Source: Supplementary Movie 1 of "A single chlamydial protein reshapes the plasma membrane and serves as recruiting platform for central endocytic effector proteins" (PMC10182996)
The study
C. pneumoniae bacteria secrete CPn0677 into human epithelial cells in the first minutes of infection. The authors use infected cells, expressed fusion proteins, purified proteins and synthetic membranes to ask what the protein does during bacterial uptake.

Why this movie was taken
It is a cell-free test with only purified protein and artificial membrane; no cells or bacteria are present. Giant unilamellar vesicles (GUVs) made of DOPC, cholesterol and 25 mol% phosphatidylserine (PS), a lipid of the inner leaflet of the plasma membrane, are labelled with the lipid dye Marina Blue (blue). Recombinant full-length CPn0677 labelled with FITC (green) is in the surrounding solution at 1 µM; blue and green together look cyan. Single-panel confocal view. The legend says 15 min of imaging, one image per minute, but the file has 61 frames, so the true time per frame is uncertain. No clock or scale bar is visible in the first and last frames.

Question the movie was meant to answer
Where is the CPn0677 signal relative to the PS-containing vesicles over time, and do the vesicles stay the same or change in its presence?

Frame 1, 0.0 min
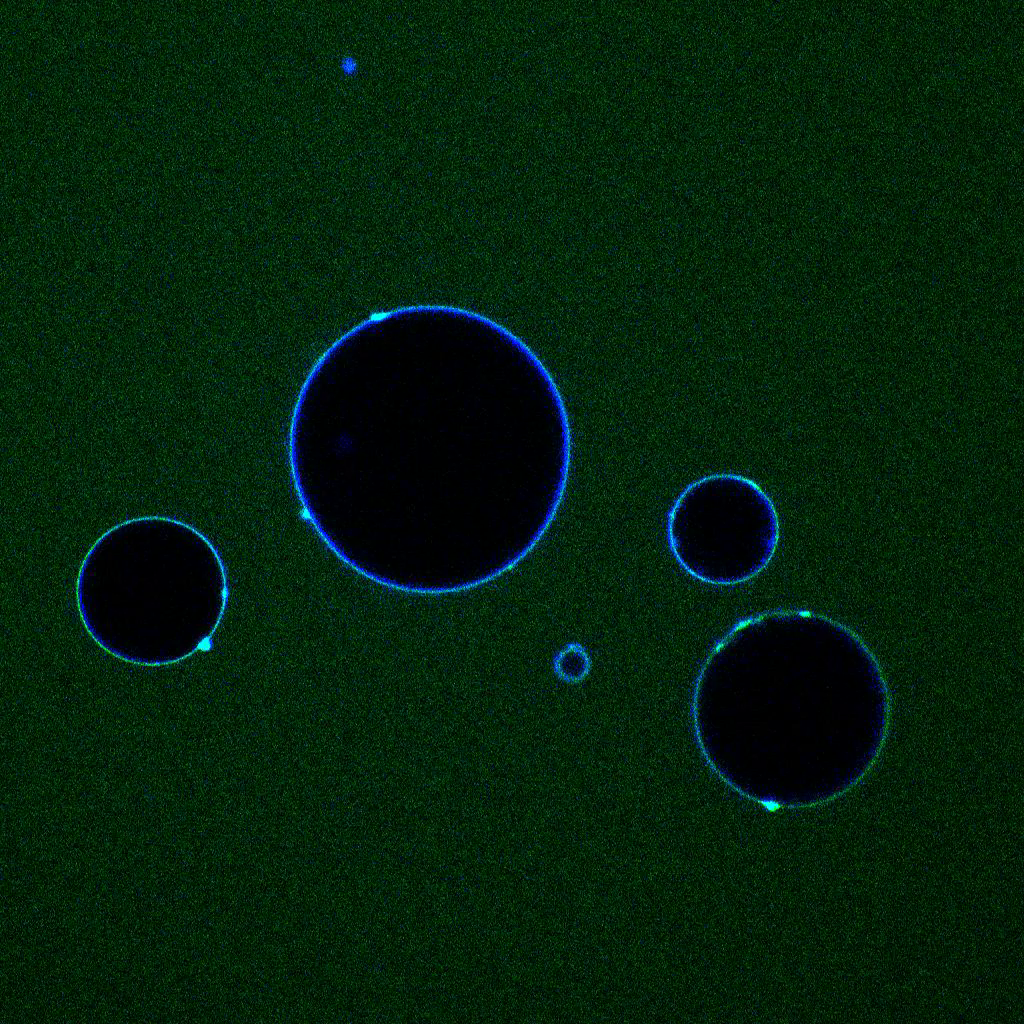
Each GUV is a closed lipid bilayer whose PS headgroups make the surface negatively charged. Without cytoskeleton, enzymes or ATP, its shape depends on tension, osmotic balance, spare membrane and whatever binds it. In living cells PS is concentrated on the cytosolic face of the plasma membrane. These vesicles probably carry it in both leaflets, so their outer surface can stand in for the face a secreted bacterial effector would meet. The experiment asks whether CPn0677 alone can bind this membrane and whether binding changes it.

CPn0677 has already reached the vesicles: FITC signal lies along the lipid-labelled rims and is stronger there than in the surrounding solution, where free protein remains. The lumens are dark in the FITC channel, so the bilayers are sealed to the protein and binding is from outside. Most vesicles are round and smooth, suggesting taut membranes. Coverage is uneven: protein and Marina Blue lipid coincide in bright patches on the rims, which could be protein clusters on locally gathered membrane or small vesicles stuck to the surface. The largest vesicle has a lipid-dominated rim, perhaps from extra inner bilayers the protein cannot reach. With no protein-free frame, I cannot tell whether CPn0677 made these patches.

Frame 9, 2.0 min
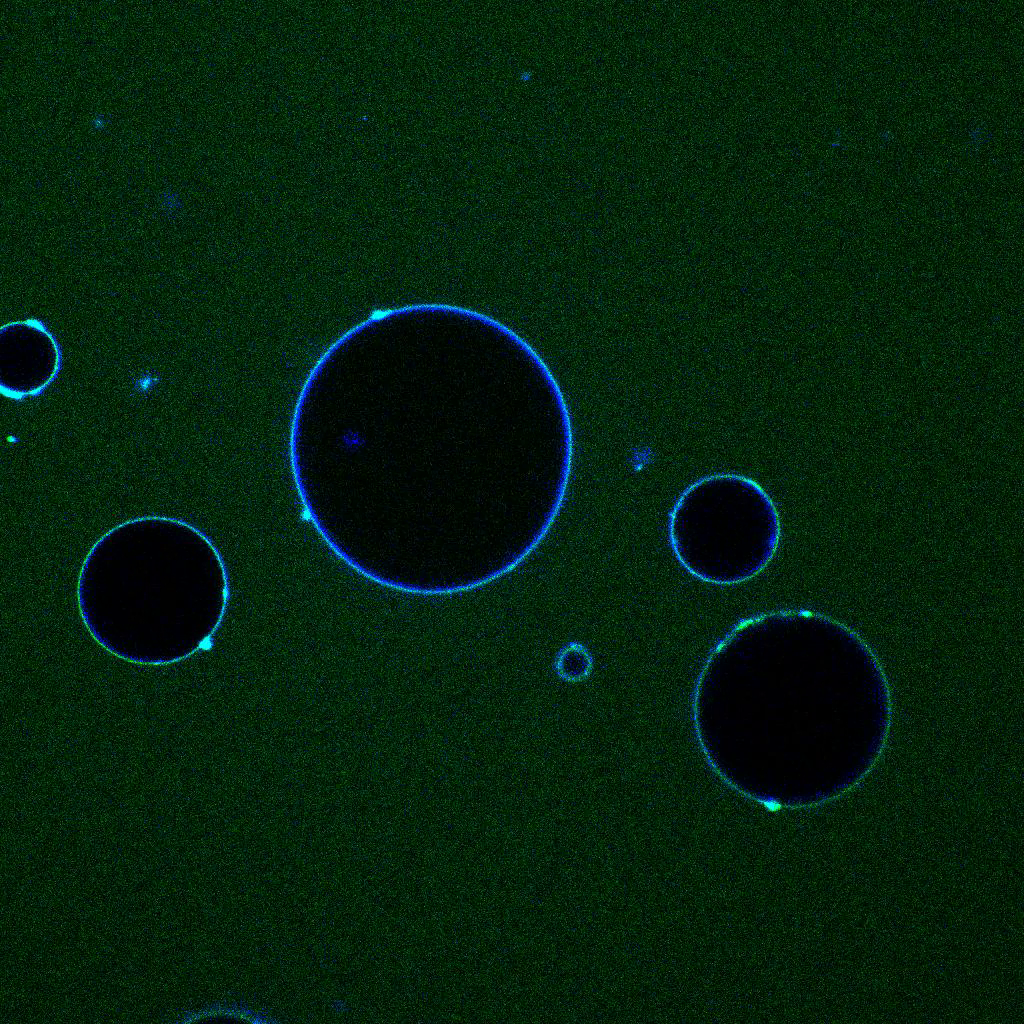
CPn0677 stays bound to the PS membranes, but over these two minutes binding does not visibly reshape the original GUVs: they remain round, with steady outlines and steady FITC on their rims. Binding was probably near steady state by the first frame, and taut vesicles have little spare membrane to bend.

The largest GUV, however, is no longer sealed. FITC signal spreads evenly through its lumen and climbs from about 2% to about 20% of the level outside, while the similarly large lower-right GUV stays near 1%, so out-of-focus light cannot explain it. Labelled protein, or free dye in the sample, is crossing this membrane through pores or defects. Whether CPn0677 opened them is unknown.

The protein- and lipid-rich patches keep their places on the rims. A small domain free to diffuse in a fluid bilayer should wander over minutes, so these are more likely attached aggregates, stuck vesicles or slow-moving protein–lipid assemblies.

A small GUV has drifted in near the left-hand one carrying thick patches rich in both protein and lipid, so membrane gathering varies between vesicles. Another small body appeared between the largest vesicle and its right-hand neighbour, then blurred, probably leaving the focal plane.

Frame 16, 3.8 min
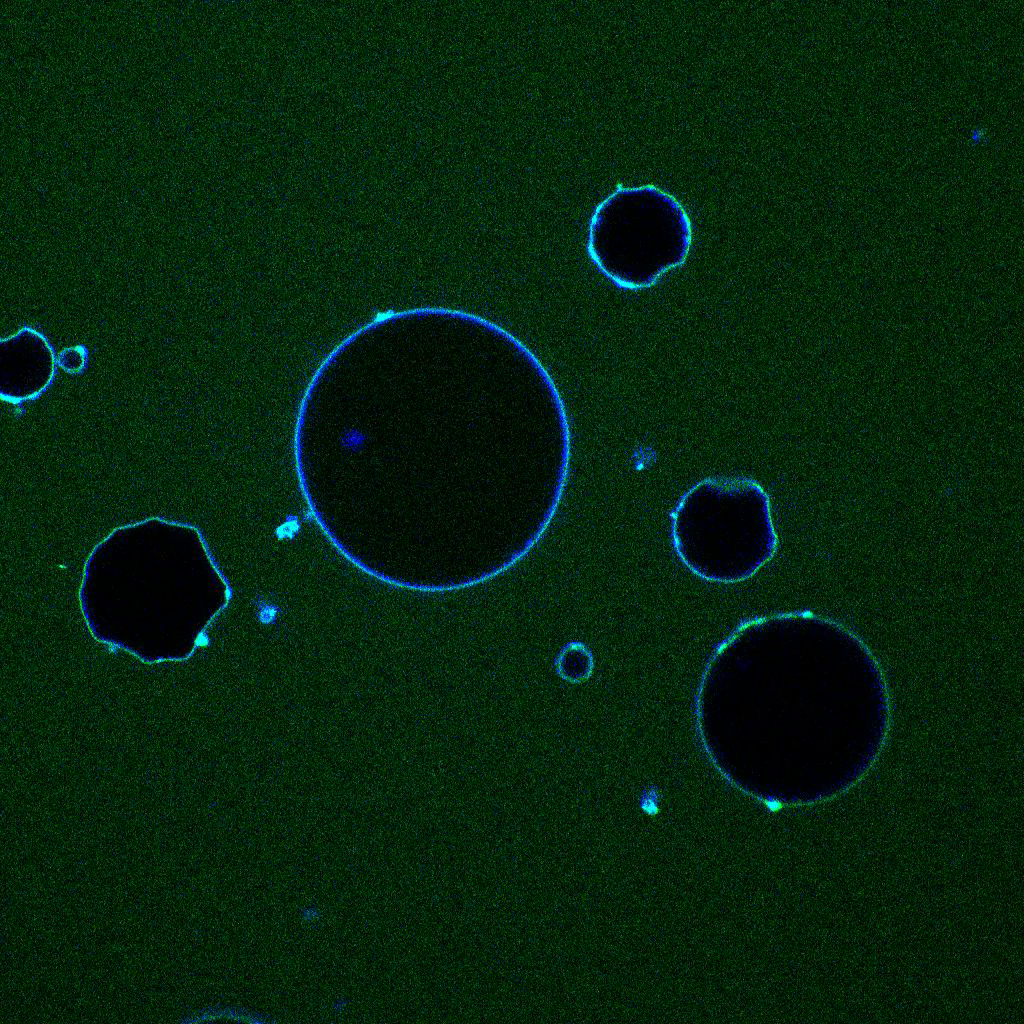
Several PS vesicles are now losing their round shape while CPn0677 coats their outer surface. The left-hand GUV flattened first, then within about a minute became scalloped, with shallow inward arcs meeting at outward corners. Dents later appeared in the small right-hand GUV, the partly visible left GUV and a newcomer that drifted in round. The membrane is thus bending away from the protein-bound face. The left-hand rim gained no FITC beforehand, so the slow step lies after binding: volume loss, or rearrangement of what is already bound.

A limp vesicle would be expected to undulate, so persistent facets point to a stiffened surface. Insertion into the outer leaflet alone would favour outward rather than inward curvature, so concavity needs spare area or lost volume. Osmotic water loss may contribute, since the largest GUV has shrunk slightly.

Leak and shape are not coupled here. The dented lumens admit almost no FITC, whereas the largest GUV stays round while its lumen fills to about 40% of the outside level.

A small particle stuck to the left-hand GUV's lower flank at about 2.2 min and has stayed, so patches can form by capture. The lower-right GUV also remains round, perhaps because it is tauter or multilamellar.

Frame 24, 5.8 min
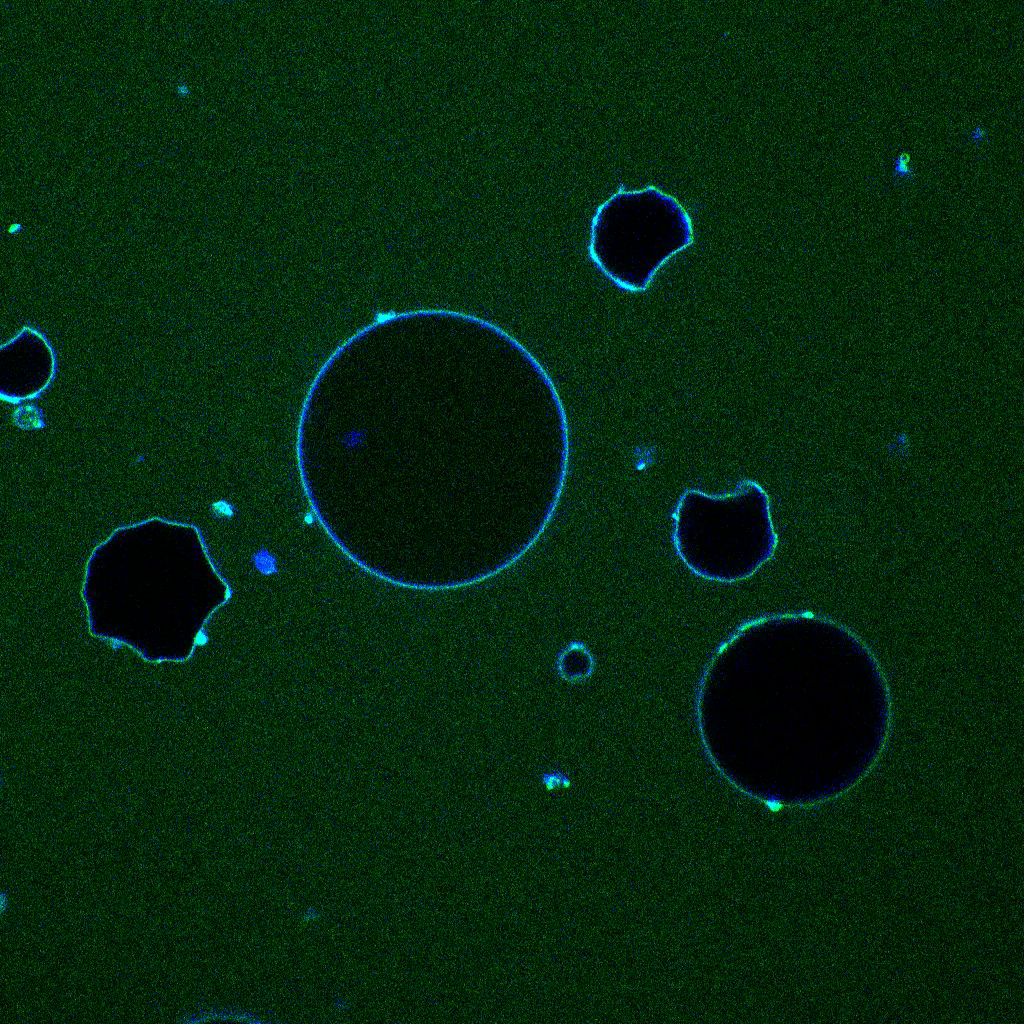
CPn0677-coated GUVs are caving in further at sites that were already dented. The dent in the upper-right GUV has widened steadily into one broad inward arc between two sharp corners, the right-hand GUV's upper dent has sunk into a cup, and the left-hand GUV's scallops have deepened with most corners held in place. The convex rims barely move, so these vesicles are probably losing enclosed volume rather than just redistributing it.

Flipping a cap inward sheds volume at nearly constant membrane area, much as a deflating thin shell buckles. A stiff bound layer could pin the corners, although corners do not consistently carry bright patches. Water loss through osmosis or small leaks could supply the volume change; the left-hand and upper-right lumens still hold only about 3% of the outside FITC, so little protein enters them. I see no dent pinching off as an internal vesicle.

The largest GUV does the opposite: it stays round while its lumen fills from about 40% to just over 50% of the outside FITC. Its section is also slightly smaller than at the start, so a hole big enough for the labelled molecules does not by itself crumple a membrane. The lower-right GUV stays round and sealed, so coating alone does not dictate the shape change.

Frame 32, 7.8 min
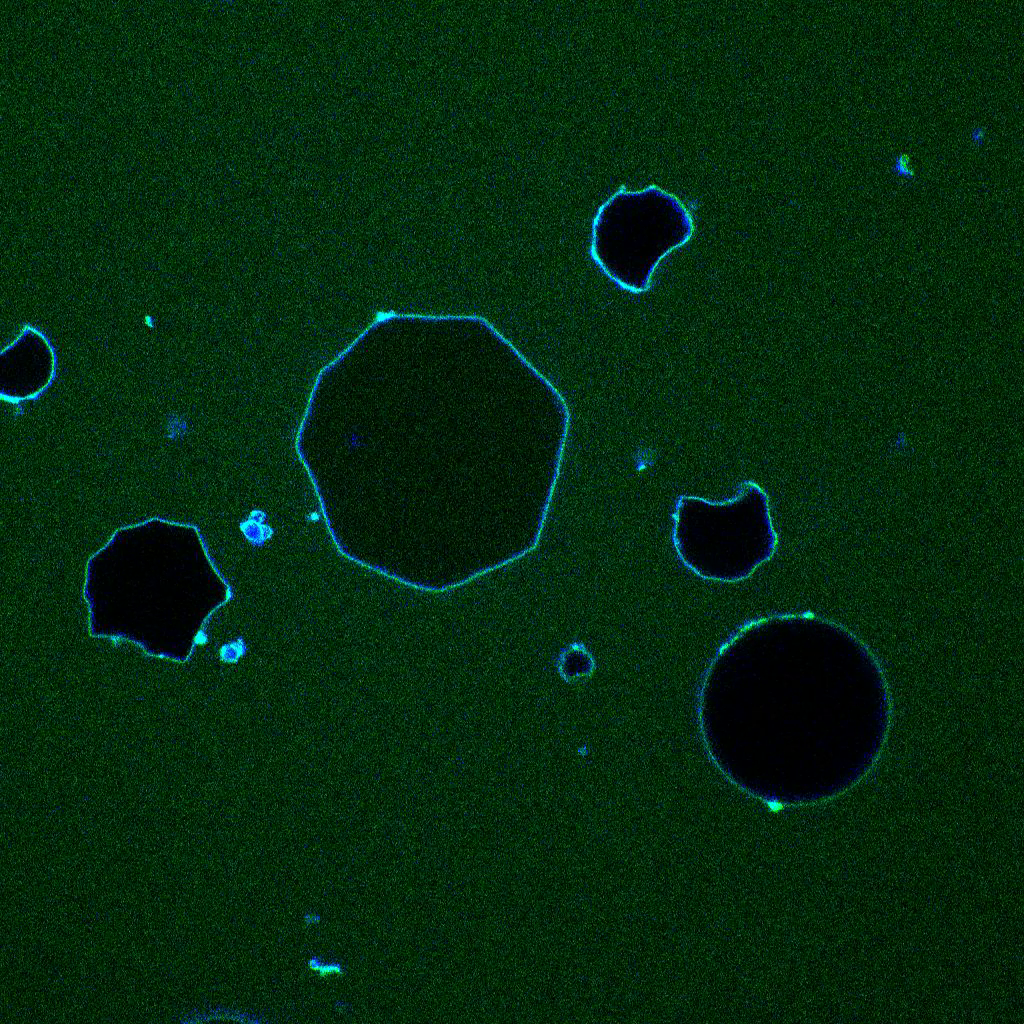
The largest GUV is now buckling too, so its CPn0677-coated membrane was delayed rather than resistant, contrary to my earlier suggestion. It shrank smoothly by about 3–4% in radius while round, flattened slightly along its flanks, then faceted around its whole circumference within about a minute; its sides have since become longer and its corners sharper. The corners stay close to the former round outline while the sides move inward, as expected if volume is lost beneath a surface that cannot shrink smoothly.

A purely fluid bilayer would not normally hold straight sides and sharp corners. Gel-phase vesicles and deflating shells can facet this way, so a solid-like coat is one explanation, though the movie does not resolve one. CPn0677 need not be the only protein able to do this: in a companion movie of the same study, PS-GUVs with actin, mini-WASP and Arp2/3 but no CPn0677 also scallop. Most corners lack bright patches, and one patch was left just outside when its flank moved inward, so patches are not required as anchors.

This lumen already holds about 60% of the outside FITC, so it buckled after becoming leaky. Its rim has lost over a third of its lipid signal since 2 min, all round, while the left-hand rim kept its own; shed lipid or a lost inner bilayer could explain that. Smaller GUVs keep denting slowly; the lower-right one remains round.

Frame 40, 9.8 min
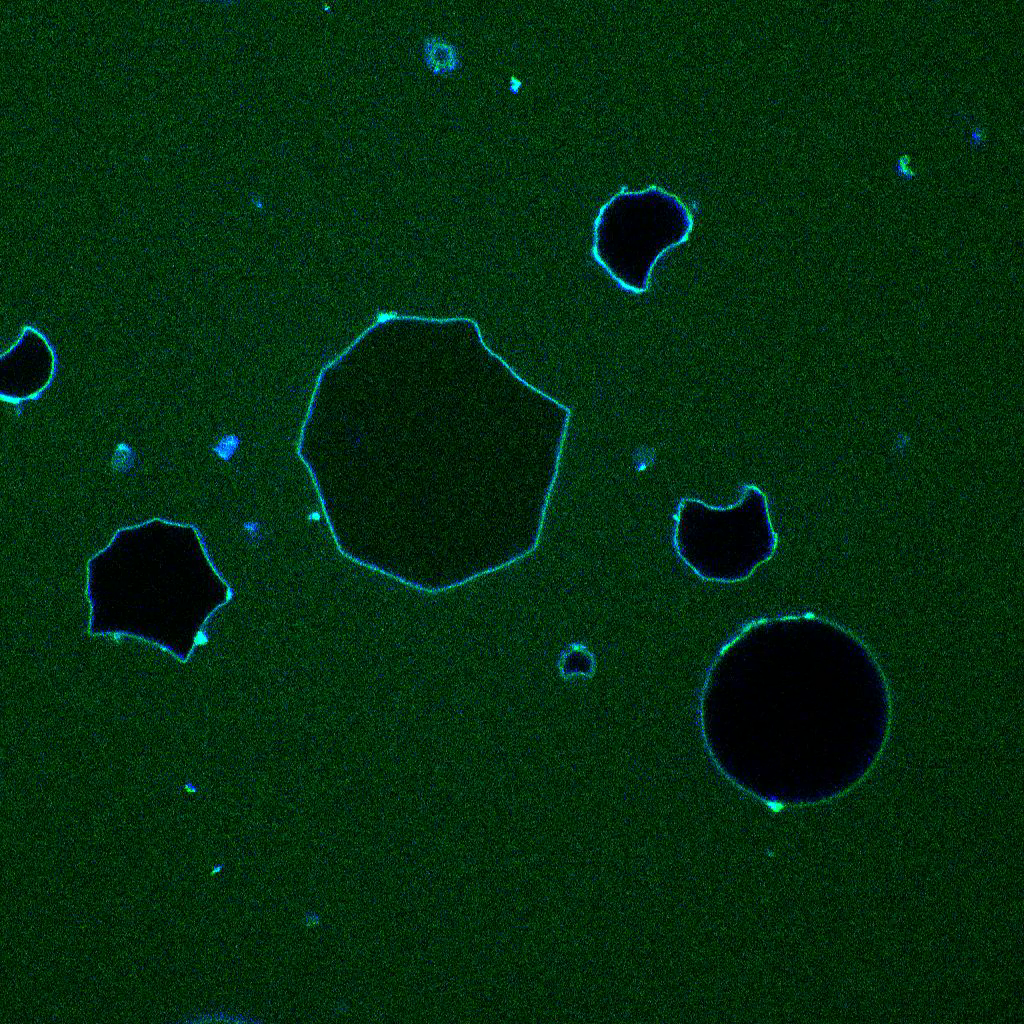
The largest CPn0677-coated GUV has moved from even faceting to local collapse. Its upper-right side bowed inward first, then sank deeper near the upper corner, while the other sides stayed nearly straight and their corners held position. A deflating shell behaves similarly: once one face gives way, deepening that dent can cost less than bending the others. This fits a stiff surface layer, although neither its make-up nor what weakened this face is known.

The left-hand GUV is simplifying its shape. Small scallops along its lower edge merged fairly abruptly into one broad arc, losing the minor corners between them. Corners are therefore not all permanently pinned, and the surface can still rearrange or snap through as enclosed volume probably falls. The tiny GUV below the largest one has also deepened its dent.

The left-hand GUV is also beginning to leak: its lumen has risen from about 4% to about 8% of the outside FITC, well after it buckled. Sharp bending may open defects, but the order could be coincidence. The largest lumen gains only a little more, to about 64%, so its entry has slowed beyond what the shrinking concentration difference alone would give; its pores may be closing. The lower-right GUV is still essentially round and sealed, with at most slight flattening beside its patches.

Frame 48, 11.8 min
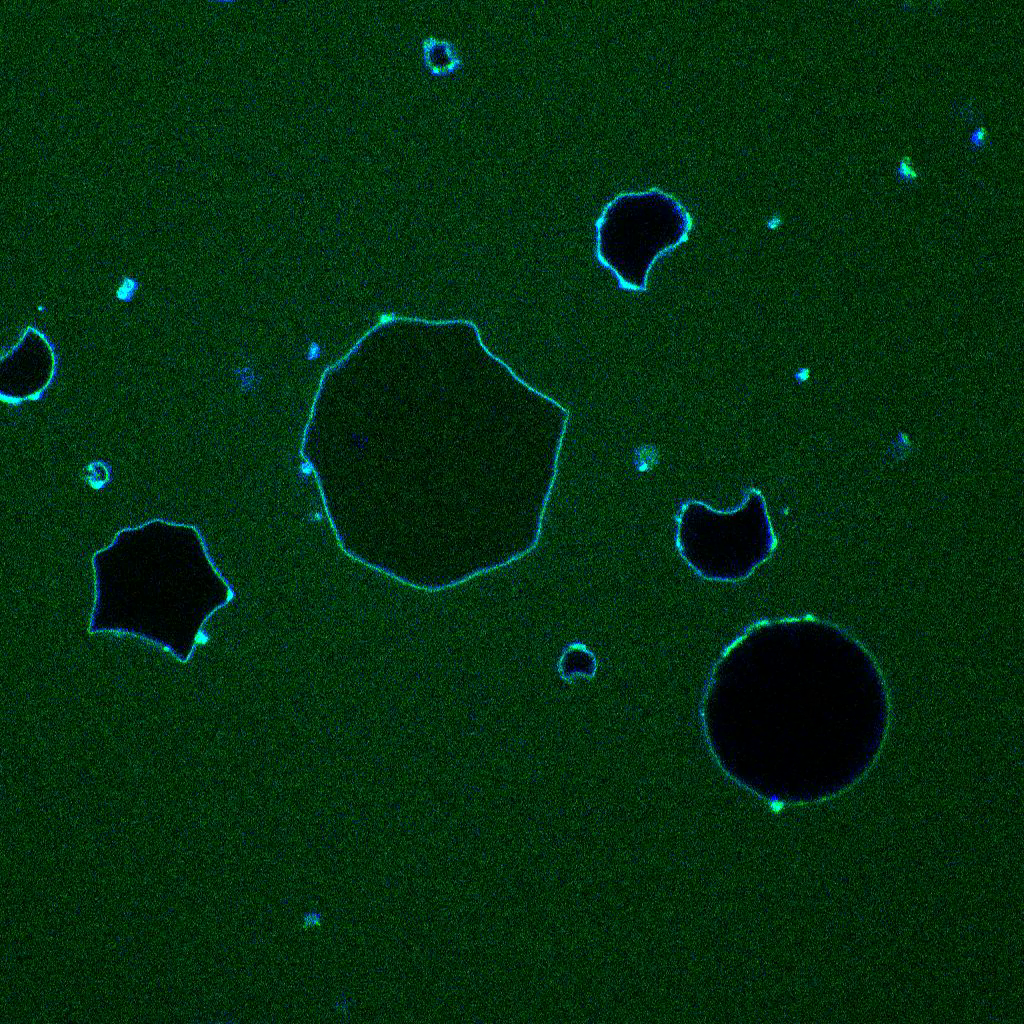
CPn0677-coated GUVs have slowed: they are settling into their buckled shapes rather than starting large new collapses. The largest GUV keeps its corners and its upper-right dent, and its outline draws in only marginally. Much of its excess volume may already be lost, or its surface may resist deeper bending. The left-hand GUV simplified a little more, as a minor corner on its outer flank was absorbed early into one smooth inward arc. This resembles the earlier merging of its lower scallops and again suggests that broad dents are favoured over several small ones.

Leakage continues although shapes have slowed. The left-hand lumen has risen from about 8% to 12% of the outside FITC, and the partly visible left GUV and the upper-right GUV are also filling slowly, so a growing number of buckled membranes admit the labelled molecules.

Small bodies rich in protein and lipid drift between these GUVs, some as touching pairs. Several come up against the left-hand GUV's rim and later leave, and one now lies beside the largest GUV's left corner. I see no fusion, lasting capture or new dent at these contacts.

The lower-right GUV remains sealed and mostly round, but its left flank is starting to flatten.

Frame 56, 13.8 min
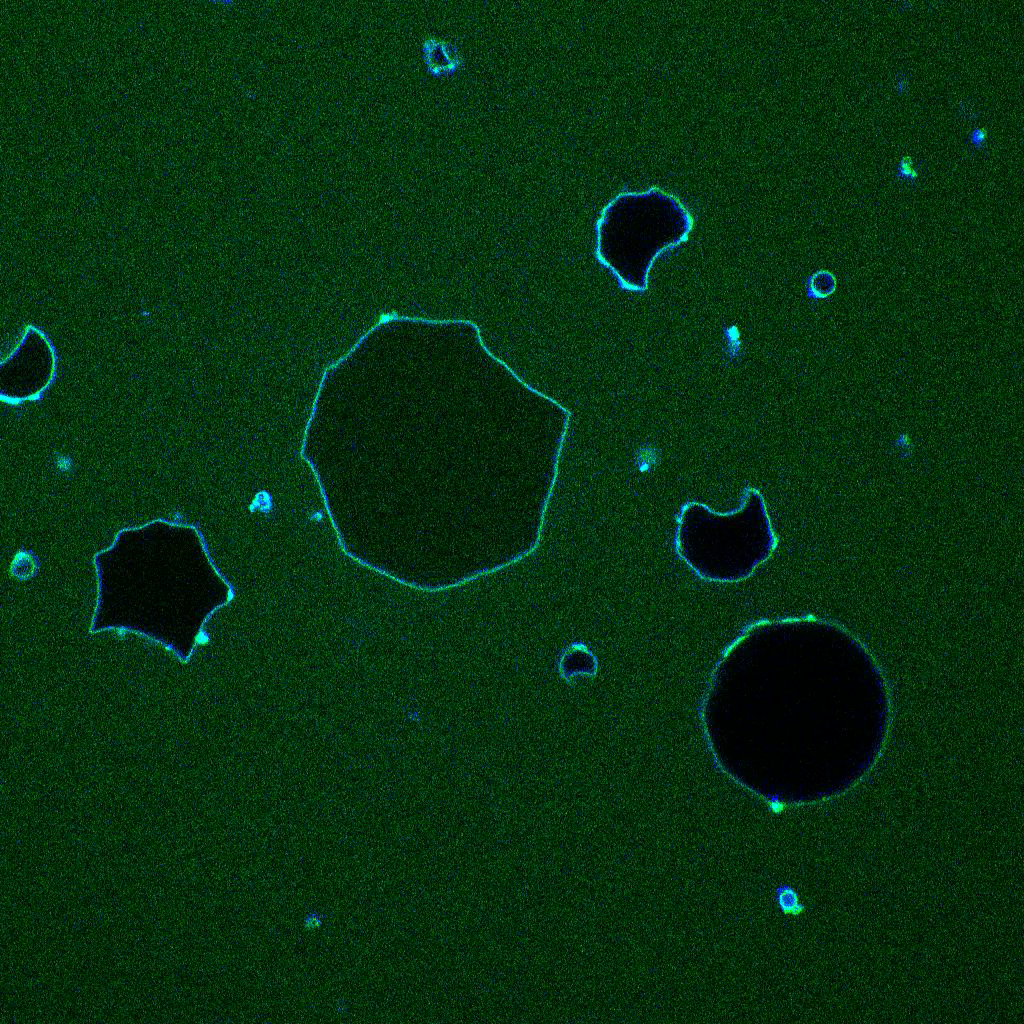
CPn0677-coated GUVs have nearly stopped changing shape, but they have not stopped leaking. The largest keeps the same corners and upper-right dent, and the left-hand GUV keeps its star-like outline. Only the deeper dents creep further: the right-hand GUV's cup and the upper-right GUV's arc curve in slightly more, with their corners held. These buckled shapes persist without the undulations expected of a slack fluid bilayer, which fits a stiff surface near balance with whatever drives volume loss.

The left-hand lumen has climbed from about 12% to about 20% of the outside FITC, and the upper-right and partly visible left GUVs keep filling too. Holes that pass solute as well as water would relieve an osmotic difference, which could help explain why these vesicles are settling, but that is a guess.

Contact between membranes still looks transient. The body at the largest GUV's left corner drifted away, and another touched the left-hand GUV's upper corner and left without visible fusion. The particle close outside the largest GUV's lower-left flank is no new arrival but the old rim patch, perhaps still tethered.

The lower-right GUV has stayed sealed, yet its left flank now shows straight sides and blunt corners while its right half remains smoothly round.

